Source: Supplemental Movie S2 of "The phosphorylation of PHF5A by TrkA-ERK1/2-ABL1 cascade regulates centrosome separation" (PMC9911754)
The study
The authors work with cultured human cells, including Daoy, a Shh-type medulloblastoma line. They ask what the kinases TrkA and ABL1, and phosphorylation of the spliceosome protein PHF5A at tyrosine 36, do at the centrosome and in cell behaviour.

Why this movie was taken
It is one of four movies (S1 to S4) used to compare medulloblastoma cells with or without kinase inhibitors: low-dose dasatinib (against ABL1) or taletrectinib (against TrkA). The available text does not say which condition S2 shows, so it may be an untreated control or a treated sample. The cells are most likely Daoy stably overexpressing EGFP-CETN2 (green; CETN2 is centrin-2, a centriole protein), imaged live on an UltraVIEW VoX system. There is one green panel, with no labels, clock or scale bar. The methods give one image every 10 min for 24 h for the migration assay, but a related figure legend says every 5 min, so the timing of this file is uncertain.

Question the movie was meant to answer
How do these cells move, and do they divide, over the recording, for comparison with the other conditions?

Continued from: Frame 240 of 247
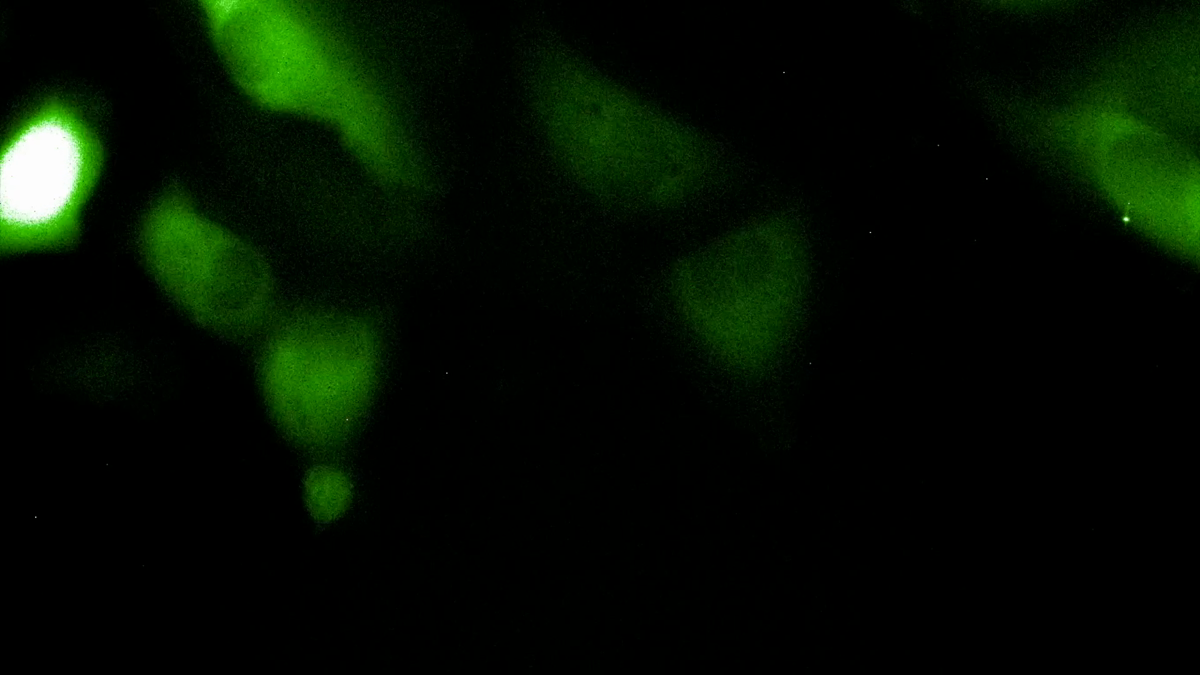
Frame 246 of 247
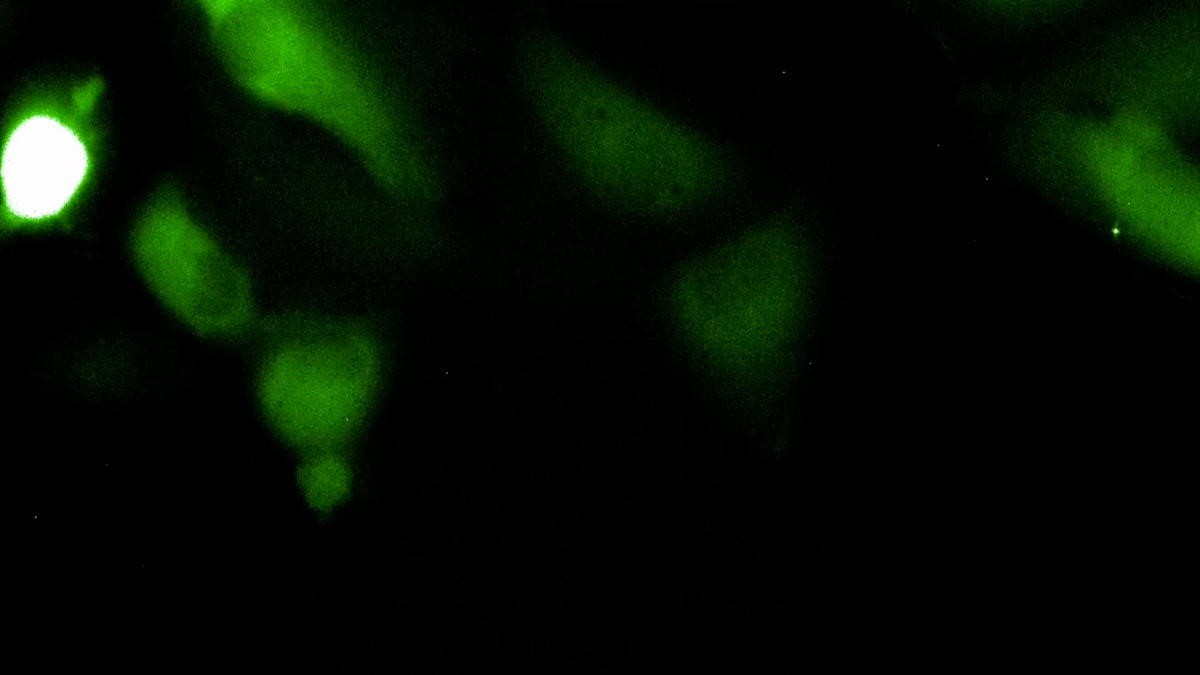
The left-edge cell goes on rounding but does not divide by this frame, the last distinct image since the file's final frame repeats it, so its fate stays open. Its blunt lower corner collapses within one interval, and the saturated core then becomes rounder and sharper-edged. A short process stands out above it and ends slightly swollen, with faint threads below, probably adhesions left holding as cortical actomyosin contracts. The first dividing cell looked similar before its furrow, which favours mitosis, but detachment or early death isn't excluded.

The second pair's upper daughter draws away from its sister. The lower one keeps a thin sheet along that border while its thick body shifts toward the stub, exposing a faint nuclear rim. The stub moves up against it; renewed contact or a surviving tether would both fit, so I can't be sure it was detached.

The far-right cell's inner taper withdraws and its nuclear oval blurs. Its centrosome shifts only slightly, and its steady advance along the margin stalls.

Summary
These cells, probably Daoy, alternate between adherent crawling and division. Soluble EGFP-CETN2 reveals their shape, and a few centrosomes show as points. Actin protrusions probably build adhesions while actomyosin pulls the body along and strips old ones. Every fifth frame repeats the one before, so the file holds 197 distinct images: about 16 h at 5 min per image, or 33 h at 10 min.

The far-right cell reversed repeatedly (frames 1–64), stretched and then moved outward (85–125), turned back (by 151) and was outward again by 231–240. Its single centrosome led, lagged or travelled with the body.

The central cell kept changing polarity, rounded by frame 59–64, began furrowing by 73 and formed two bodies by 85. These pressed together and looked like one twin-lobed cell at 100, but were nearly apart by 151 and clearly two flattened cells by 194. The lower-left cell rounded by 170 and divided by 186; its daughters respread and largely separated by 246. The left-edge cell rounded from about 238 and stays undivided at the end, so its fate is unknown.

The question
The movie answers partly. The cells move, but mostly by reshaping and reversing within a small area: the far-right cell's centrosome ends only about a tenth of its summed path from where it began. They also divide: two divisions are visible (frames 59–85 and 170–194), each with the furrow about 11–13 images after rounding (roughly 1 h at 5 min, 2 h at 10 min), and a third cell rounds as if entering mitosis (238–246). Another cell rounded near 51, stayed compact for dozens of frames and spread again (116–123) without visibly dividing.

Absolute speeds and cycle times cannot be given because scale and interval are uncertain. Spindle poles and abscission are unresolved, and cells cross the field edge. The condition is unstated here and for the three companion recordings. In S3 a divided cell's halves stay pressed together to the end; in S4 a rounded cell blebs and respreads as one body, whereas both divisions in S2 give separated cells. With so few divisions and no condition labels, nothing here identifies a TrkA or ABL1 effect.

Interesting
First, the far-right cell's centrosome is only intermittently coupled to migration: protrusion preceded its movement near frame 151, and it moved opposite the body's bulk near 218. Perhaps adhesion and cortical tension set direction, with the centrosome following. The uncoupling is fairly certain, its cause is not, and this is one cell. In U2OS cells, destroying the centrosome made them lose polarity [PMC3009746], so it may still stabilize a front it does not choose. Tracking nucleus, centrosome and front in many of these cells, with centrosome ablation, would test it.

Second, the first daughters stayed joined or overlapping for about 50 images before separating (85–151). Delayed abscission or slow adhesion recovery could explain this. Prolonged contact is clear; a bridge is a guess. Midbody, membrane and DNA markers would decide.

Third, the lower-left cell left a stub, its division lined up toward it, and one daughter spread there (170–246). The stub blebbed and contracted near 221–231. This suggests adhesion memory, as when daughters respread along the mother's retraction fibres in other cells [PMC7614879], and possibly contractility without a nucleus. I am moderately sure of the alignment but unsure the stub was detached. Labelled adhesions, membrane and DNA, plus micropatterns, would test this.

